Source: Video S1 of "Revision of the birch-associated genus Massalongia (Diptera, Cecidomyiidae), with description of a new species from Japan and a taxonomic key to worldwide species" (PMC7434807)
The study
The authors describe a new gall midge, Massalongia nakamuratetsui, which makes galls on leaf midveins of the birch Betula grossa in Japan, and revise the other species of the genus using morphology and a DNA barcode. Mature larvae leave the galls in late October and overwinter in hyaline (glassy, see-through), bottle-shaped cocoons spun on leaf litter.

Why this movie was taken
It is the only supplementary video and accompanies the account of the cocoon and life history. It shows a cocoon with a larva inside, in what looks like a clear dish; fine metal points enter the view later. Living mature larvae are orange; no marker or stain is mentioned. Single colour view, apparently through a stereomicroscope. The paper does not describe the filming set-up, and no clock, scale bar or frame interval is given, so real time and size are unknown. Some frames are repeated.

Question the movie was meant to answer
How does the cocoon behave in contact with water, and does water get to the larva inside?

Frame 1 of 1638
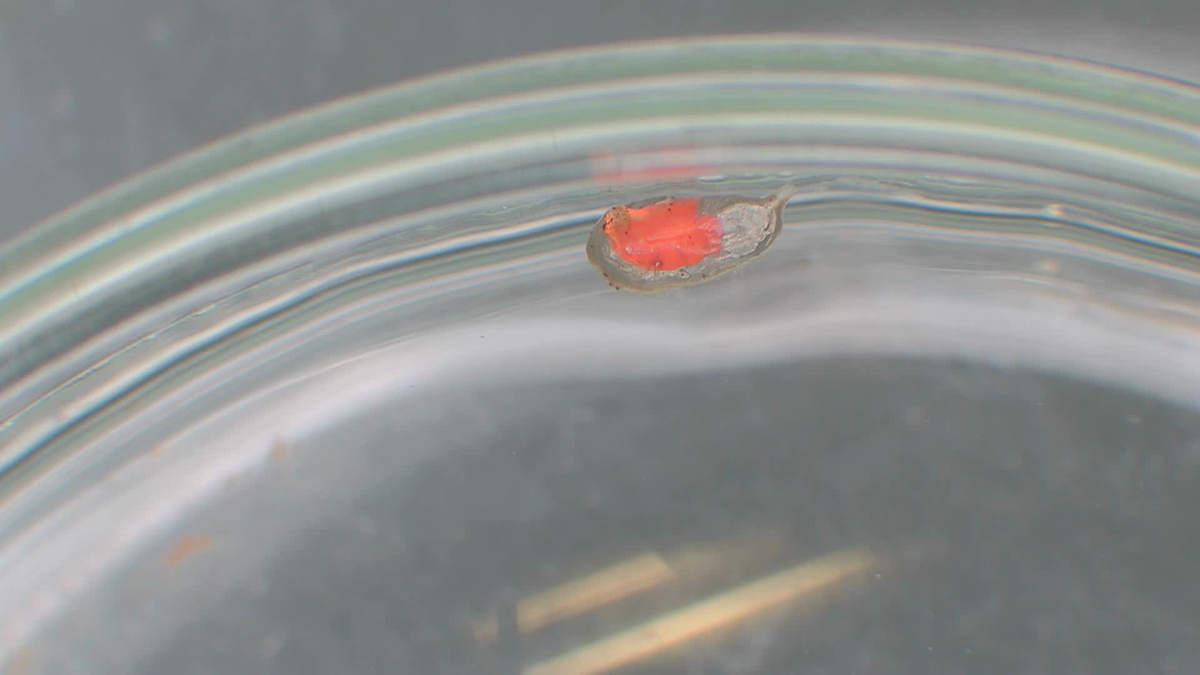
The system is a mature gall midge larva sealed in the silk cocoon where it will spend the winter. The larva leaves its birch gall in late October and spins this bottle on leaf litter. In other cecidomyiids the silk comes from the larval salivary (labial) glands, and the enclosed larva typically lies dormant on stored reserves. Such a larva still has to exchange gas through its spiracles, so on wet litter the wall probably has to limit flooding and water loss while letting oxygen in. The movie asks whether the wall and its narrow neck keep water out.

At the start the cocoon looks intact and holds its bottle shape, with one end rounded and the other drawn out into a thin neck. The larva, visible through the wall by its own body pigment, fills the rounded part and leaves the neck end unoccupied. That space looks pale and crinkled, which could be trapped air or folded silk; one frame cannot tell. The cocoon rests by the dish wall, where the bent lines around it suggest a water meniscus, so it may be floating and drawn there by surface tension. Neither buoyancy nor dryness inside is shown yet, and a still frame cannot show whether the larva is moving.

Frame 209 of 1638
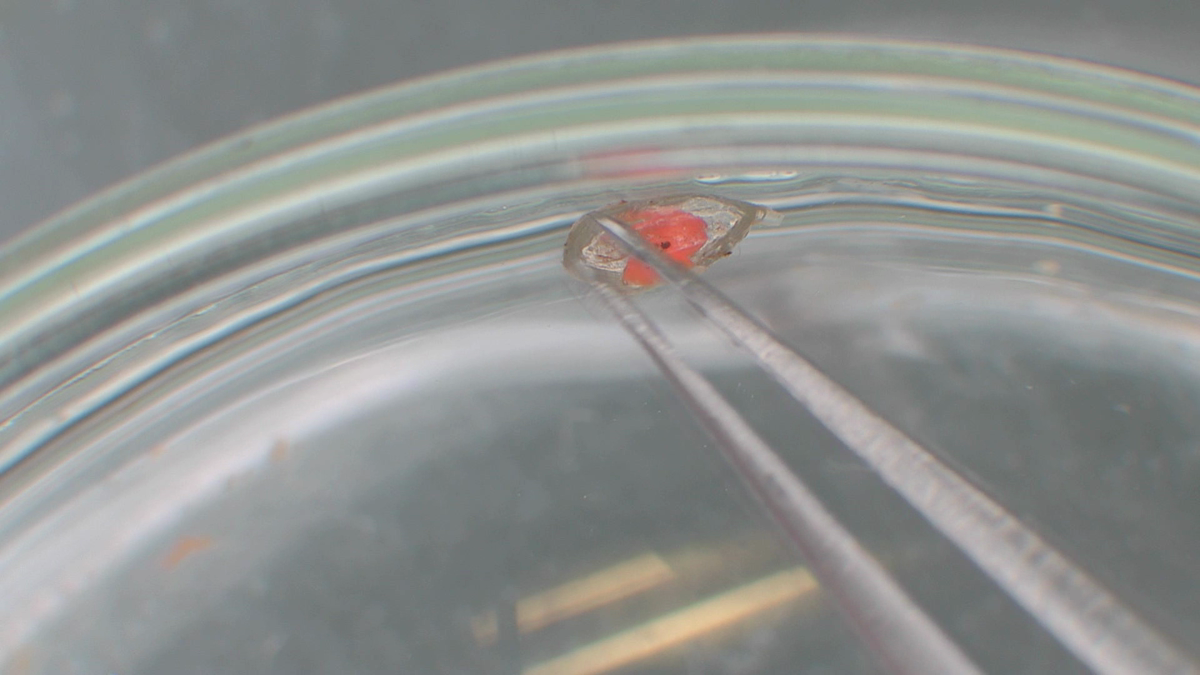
The cocoon behaves like a light body held at the water's edge: each time the forceps release it, it swings back to lie along the dish wall. They first close near the boundary between larva and neck and swing the neck toward open water while the rounded end stays by the wall. Around frame 142 the tips already stand clear in the dimpled water with the neck still pointing outward, and by frame 154, with the tips out, the cocoon lies along the wall again. After another pull it does the same (frames 184 to 190), then rests untouched until the tips come back over it. The flattening water surface probably realigns it. A wet film could still hold the rounded end to the wall, and any dips here are shallow and blurred, so buoyancy is likely but not proven.

The bottle outline survives with no obvious tear, as expected of a stiff silk wall. The larva now sits nearer the middle, with pale space at both the rounded and neck ends. Different specks face upward, so the cocoon has rolled, although the larva may also lie loose and have slid. Nothing suggests it moved itself. The persisting pale spaces fit trapped air, but folded silk remains possible, so dryness inside is unproven.

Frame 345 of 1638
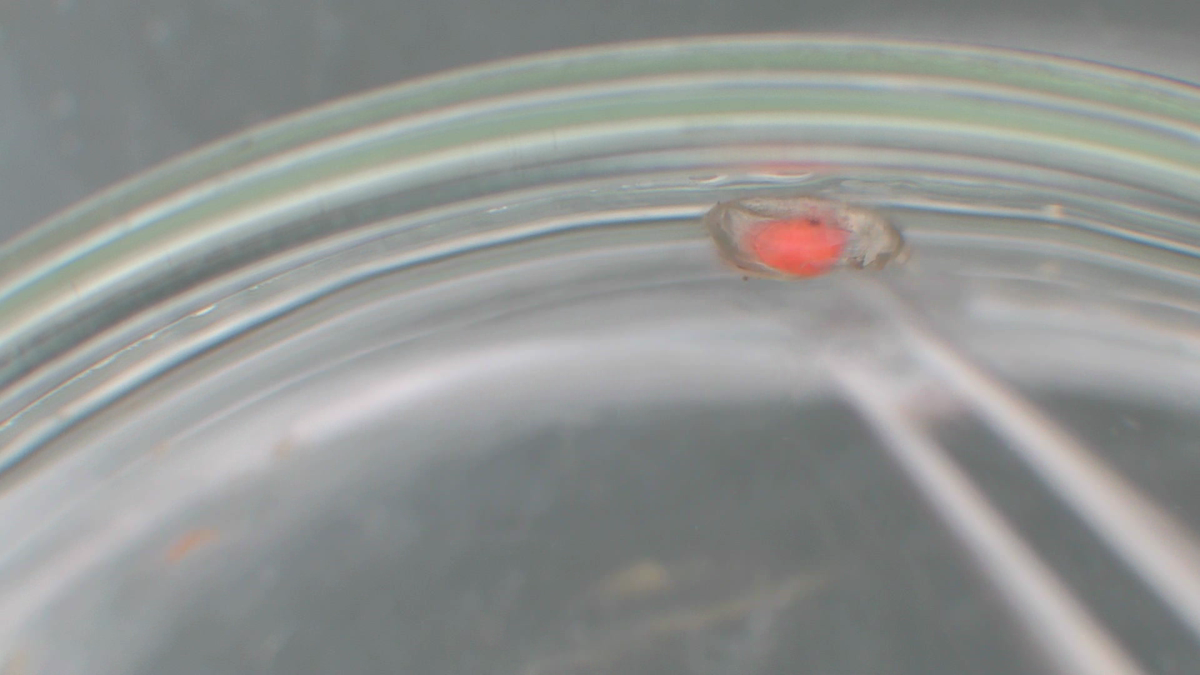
The cocoon is turned end for end, slips free in open water, and is then held under, and each time it regains the wall, which favours a floating, air-holding capsule. The forceps first swing it until the neck points the opposite way along the wall (frames 214 to 232). They then pull it off the wall, and it escapes: by frame 250 it lies at the wall again, neck in its original direction, while the empty tips remain in the water some way off. The tips did not carry it back. A floating object and a wall that bend the surface the same way attract each other (PMC8004620), so a light capsule would be drawn up the meniscus like this.

After another grip at the neck, the forceps straddle the cocoon and hold it away from the wall (about frames 322 to 343). The water surface crosses the shafts behind it, so it is probably submerged. By the end it is back against the wall while the tips blur as they lift away; one tip is still near the neck end, so this second return could have been helped.

The silk wall takes this repeated gripping without visible collapse. The larva stays compact, with pale space persisting at both ends and no obvious influx of water. Its apparent position shifts as the cocoon is turned, so passive sliding or a changed viewing angle explains this better than larval movement.

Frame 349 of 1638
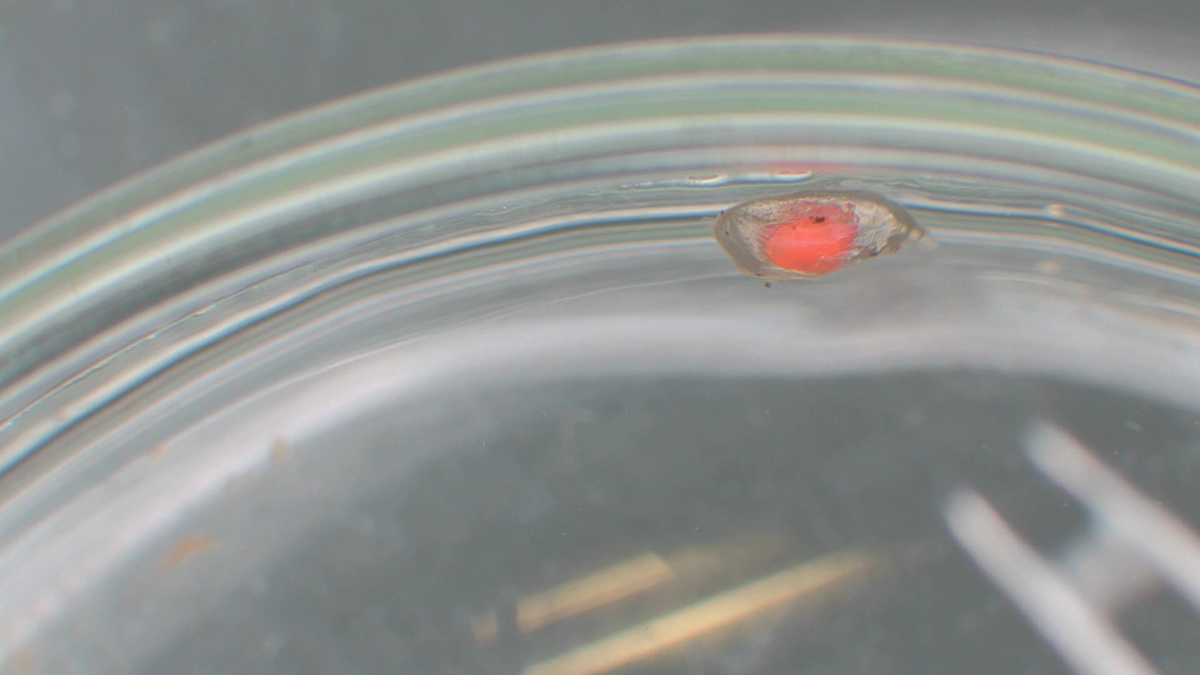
The cocoon now stays at the water's edge with nothing holding it. The forceps withdraw well clear within these few frames, while the cocoon remains beside the dish wall. At the last note one tip still reached close to the neck end, so release is certain only now. The cocoon shifts slightly along the wall toward its neck and turns a little, which probably reflects the parting tips or the relaxing water surface. It does not sink or drift away from the wall. That fits a light, air-holding capsule pinned by surface tension, but a wet film sticking it to the wall would look the same.

The silk wall keeps its bottle outline after release, and its tapering neck shows more clearly. The larva remains compact, with pale, crinkled space still at both ends, so there is no visible sign of flooding. Its slight change in apparent shape follows the cocoon's turn and is not evidence of larval movement.

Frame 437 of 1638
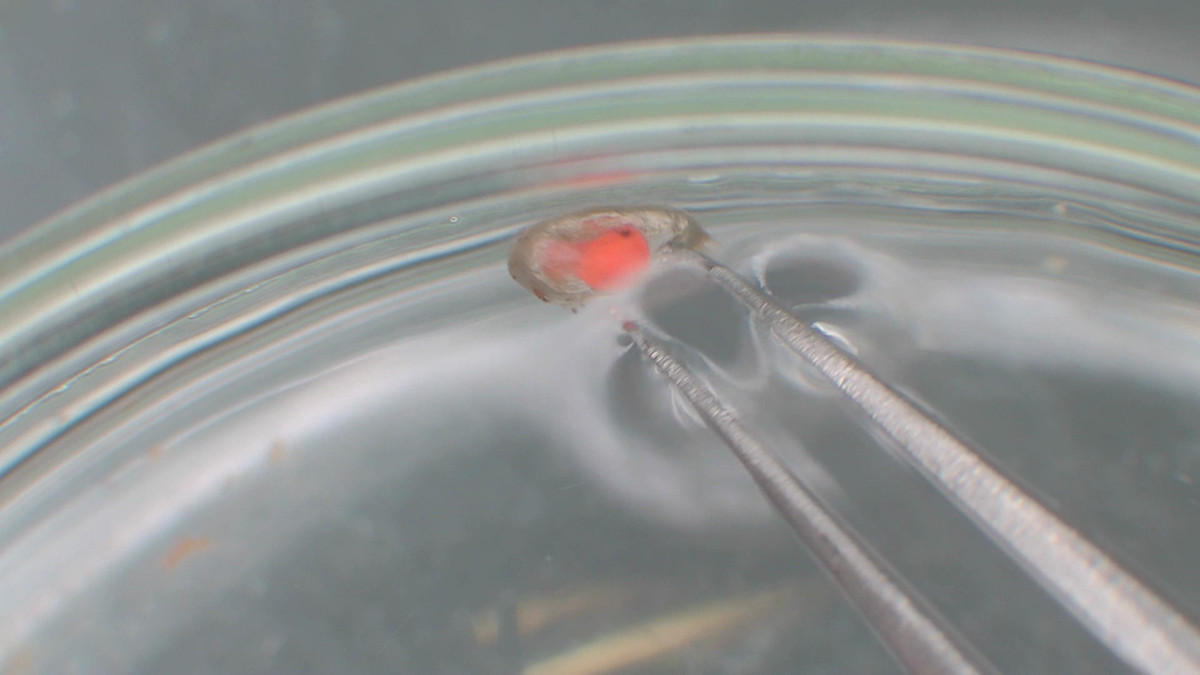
The cocoon is held under water and, when released, returns to the surface by itself, the best evidence so far that it is buoyant. The forceps grip it and drive it down and away from the wall, holding it there for about 30 frames (roughly 382 to 412). The water surface rings the shafts well behind the tips, and the cocoon loses focus as it leaves the focal plane. The tips then open. Within about three frames the cocoon is already near the wall, and by frame 418 it lies sharp against it, while the empty tips are well behind and one shaft still crosses the bent water surface. The forceps therefore did not carry it. Lift from gas inside probably raised it and the meniscus drew it in. A wet film cannot explain this return.

During submersion the neck end stays pale beside the larva and no water front is seen entering, which fits retained air. Afterwards the wall keeps its shape and the larva stays compact. The forceps then return to the neck and the cocoon moves along the wall toward its rounded end, so that shift and the larva's changed outline are probably passive. So brief a dip cannot show lasting waterproofing.

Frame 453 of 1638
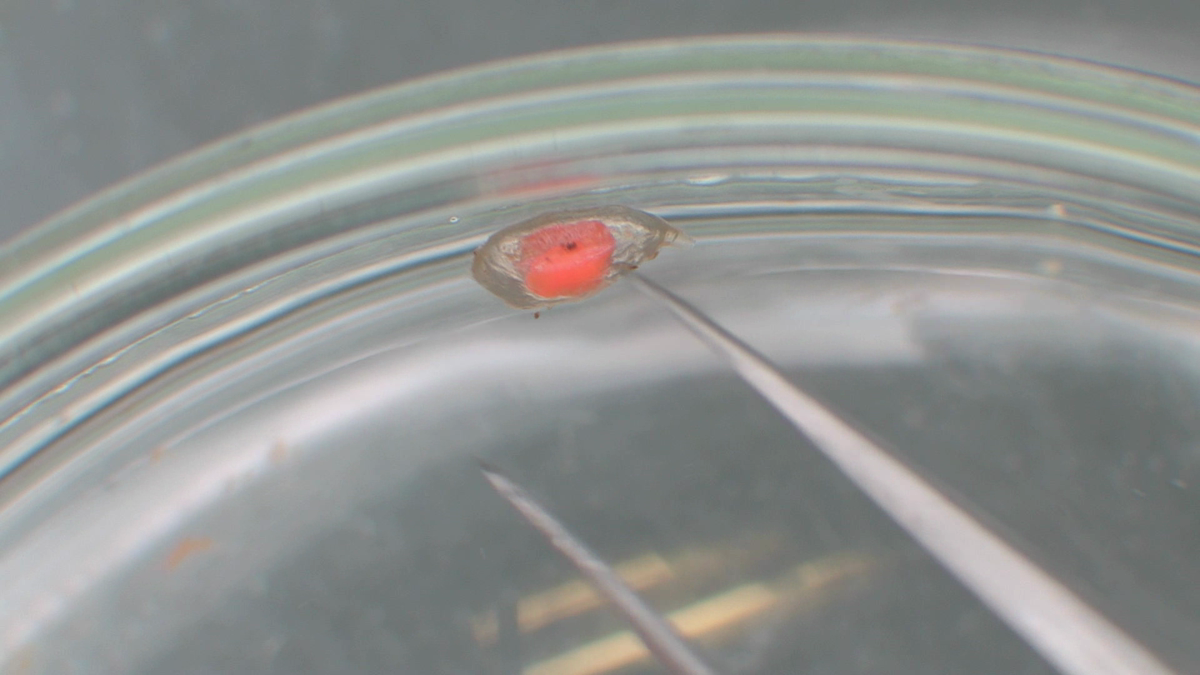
The cocoon stays at the water's edge once the forceps come out of the water, as expected of a gas-holding capsule that surface tension pins at the meniscus. While the tips are still in the water, one of them rests at the neck and the cocoon slides a short way along the wall toward its rounded end. The dimples around the tips then vanish, the surface flattens, and the cocoon stops, neither sinking nor drifting off. The tip probably pushed it, directly or through the distorted surface. One tip then comes back beside the neck, perhaps without touching it.

The larva now looks broader and sharper, and the dark spot that lay near its upper edge now lies over the middle of its body, so the cocoon has probably rolled slightly about its long axis. The spot keeps the same place halfway along the bottle as after earlier releases, so it is probably a speck on the silk rather than part of the larva. Crinkled pale space remains around the larva at both ends, so the earlier dip left no visible flooding, though slow seepage is not excluded.

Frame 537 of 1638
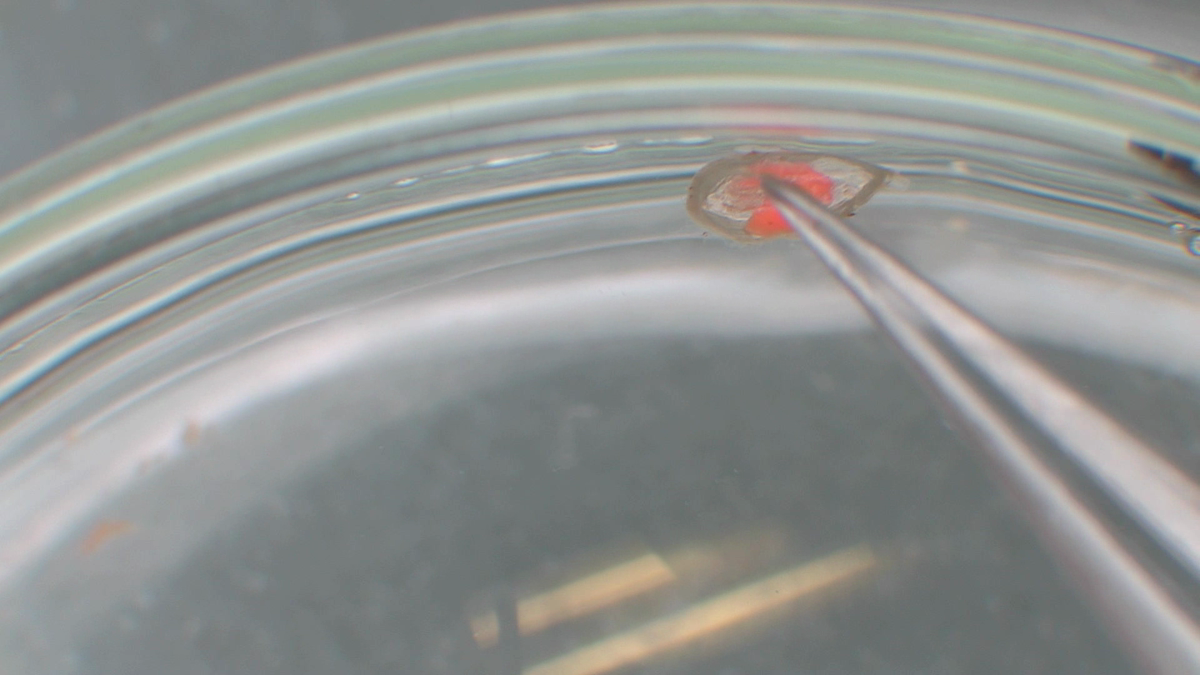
The cocoon escapes the forceps during another dunking and can be followed back to the wall, strengthening the case for buoyancy. The tips close around it and take it under, with its neck trailing and the water surface bent around the shafts. It then slips backward between the shafts, past the point where they cross the water surface, and leaves the view while the tips stand empty underwater. Gas inside probably lifted it free, though a squeeze could have flicked it out. When the forceps lift and the surface flattens, it reappears blurred with motion, crosses the open water, and lies at the wall by frame 511, further along toward its neck. The lifted tips pass over it during this crossing but are behind it near the wall, so meniscus attraction fits best, although a first push from them is possible.

The silk wall keeps its bottle outline, now a broad translucent rim around a pale, crinkled space at both ends, with no visible flooding. Before the tips return, the larva already shows a smooth, bright part beside a veiled part, with the same dark speck uppermost as after earlier releases. This look therefore probably depends on which side of the bottle faces up. The closed tips finally overlie the larva and hide part of it, so its divided shape is not evidence of injury or movement.

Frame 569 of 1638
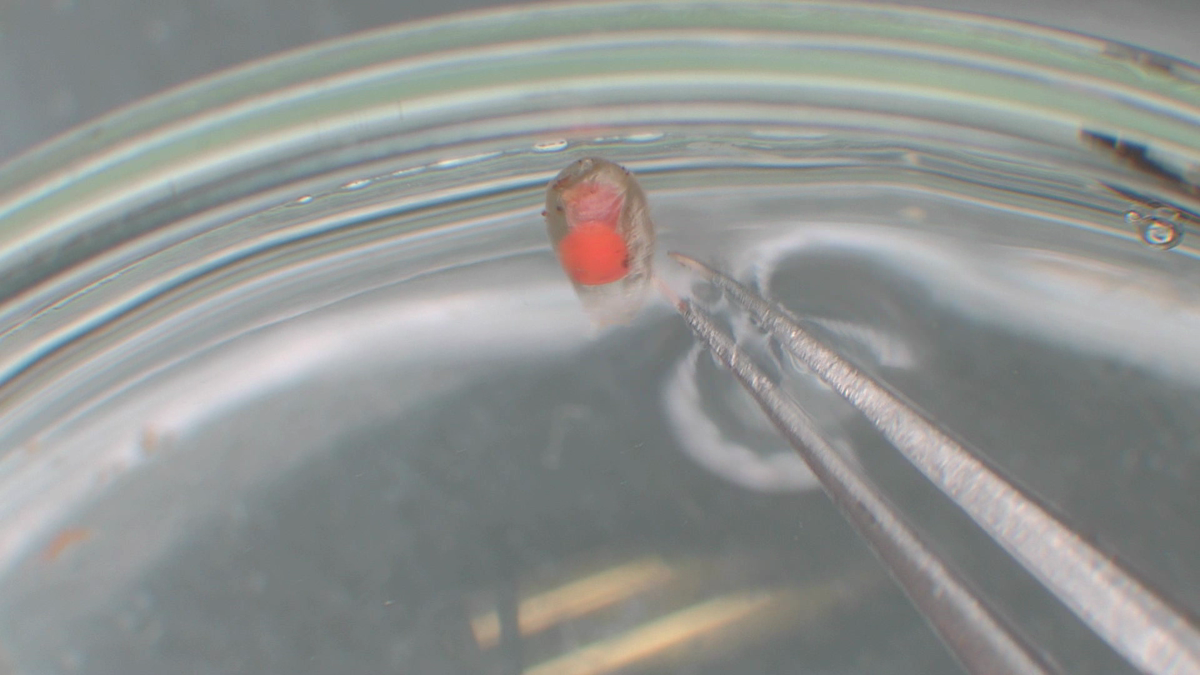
The cocoon pivots at the water's edge, as a light capsule held by surface tension would when nudged. The tips slide off the larva toward the neck and enter the water, dimpling the surface. The cocoon first moves along the wall toward its rounded end, then its neck swings out toward open water while the rounded end stays near the wall. The tips or the surface they distort probably drive this. Such easy turning argues against a film sticking its whole side to the wall, but is not new proof of buoyancy, since the tips remain beside the neck.

With the tips off it, the larva still shows a bright rounded part toward the neck and a paler part toward the rounded end. Refraction at a tilted, part-wetted wall, larval contact with one side of the silk, or a bent larva could explain it. The neck fades, probably dipping or going out of focus; the wall keeps its shape, and no water front is seen entering.

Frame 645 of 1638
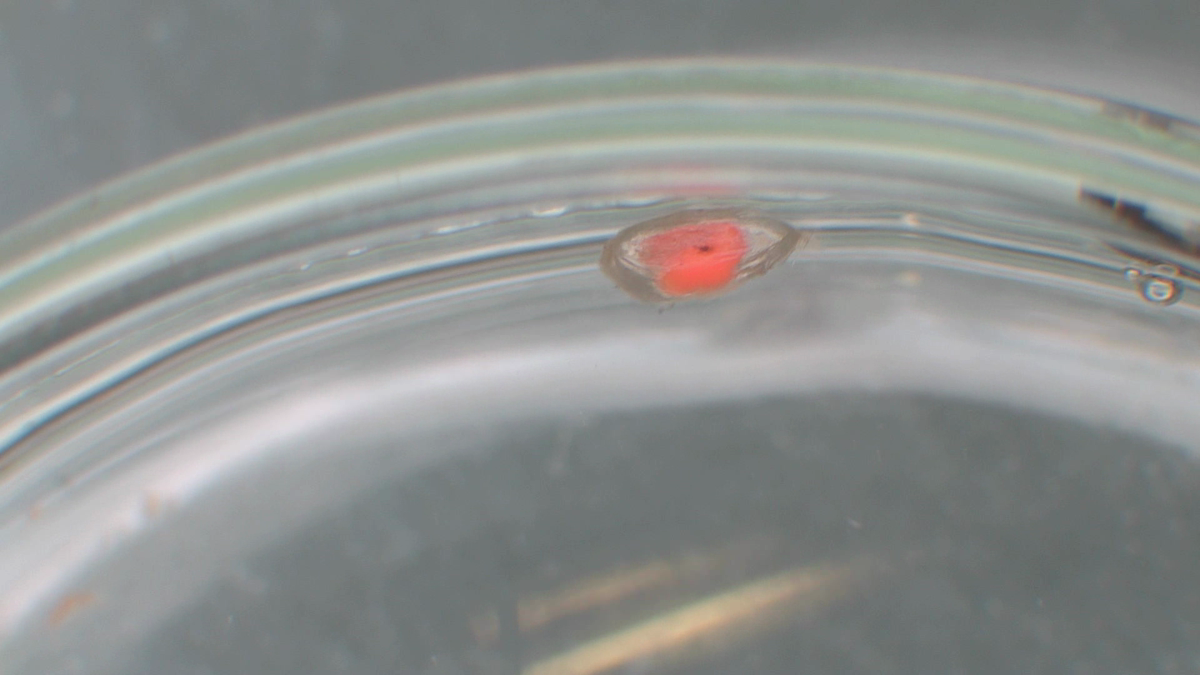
The cocoon settles lengthwise against the dish wall and then rests there untouched, its longest undisturbed spell so far. Its neck swings back within a few frames as the tips lift out and the dimpled surface flattens. Relaxing surface tension probably aligned the floating capsule with the meniscus, though a nudge from the parting tips is possible. With the forceps gone it neither sinks nor drifts; its final shift matches that of the wall and a nearby bubble, so the dish moved and carried it along. This fits a capsule still holding gas after the dunkings, although resting against the wall adds no separate proof of buoyancy.

The neck is visible again with no obvious damage, and crinkled pale space persists at both ends without an advancing water front. The larva no longer looks bent, but a smooth, bright part still lies beside a veiled, crinkled part, much as when this side faced up before. The larva may press against the silk on the bright side while gas or folded silk veils the rest. Its outline and the dark speck then hold steady, as expected of a quiescent larva, but so short a rest cannot demonstrate dormancy or exclude slow seepage.

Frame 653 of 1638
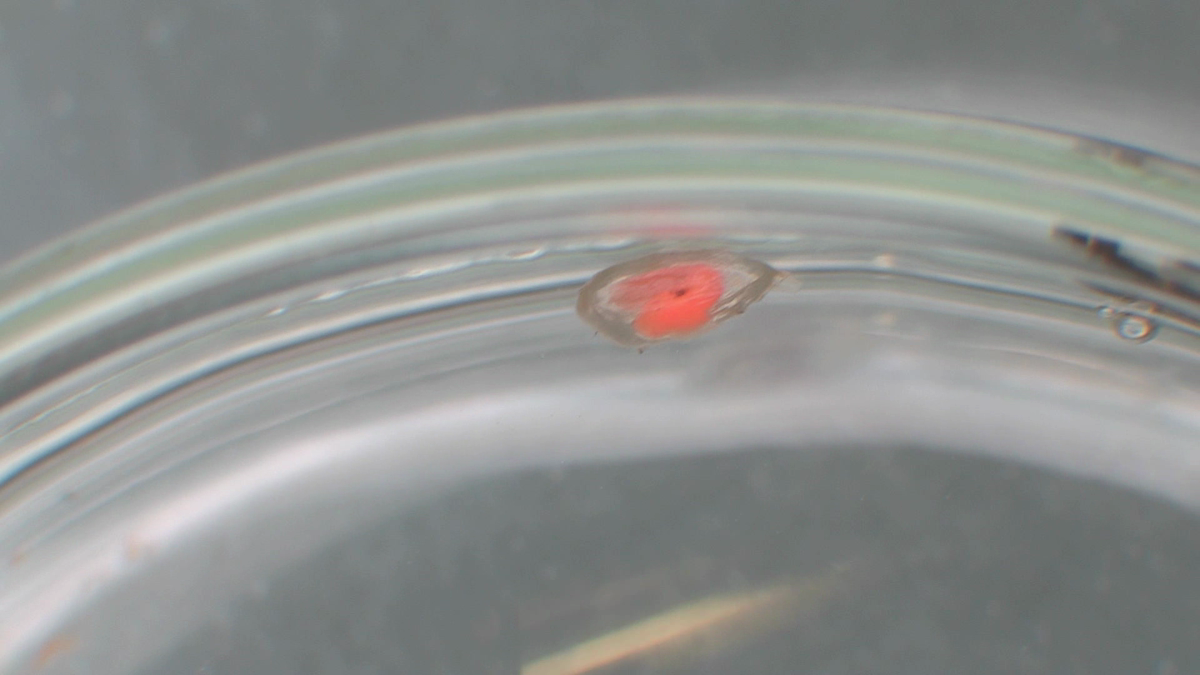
The cocoon stays put at the water's edge, untouched, and the system does not visibly change. The cocoon, the dish wall and the nearby bubble shift together while the lamp reflections stay nearly in place, so the dish itself was moved. The cocoon travelled with it without visible lagging, rolling or swinging of its neck, which suggests that surface tension or a wet film holds it to the wall. This adds no evidence of buoyancy.

The larva keeps its outline, and the dark speck keeps its place over it; the brief softening midway affects the surroundings too, so it is blur rather than larval movement. The crinkled pale space persists at both ends with no water front advancing from the neck. That extends the undisturbed spell without visible flooding, but only slightly, and slow seepage would not show over so short a time.

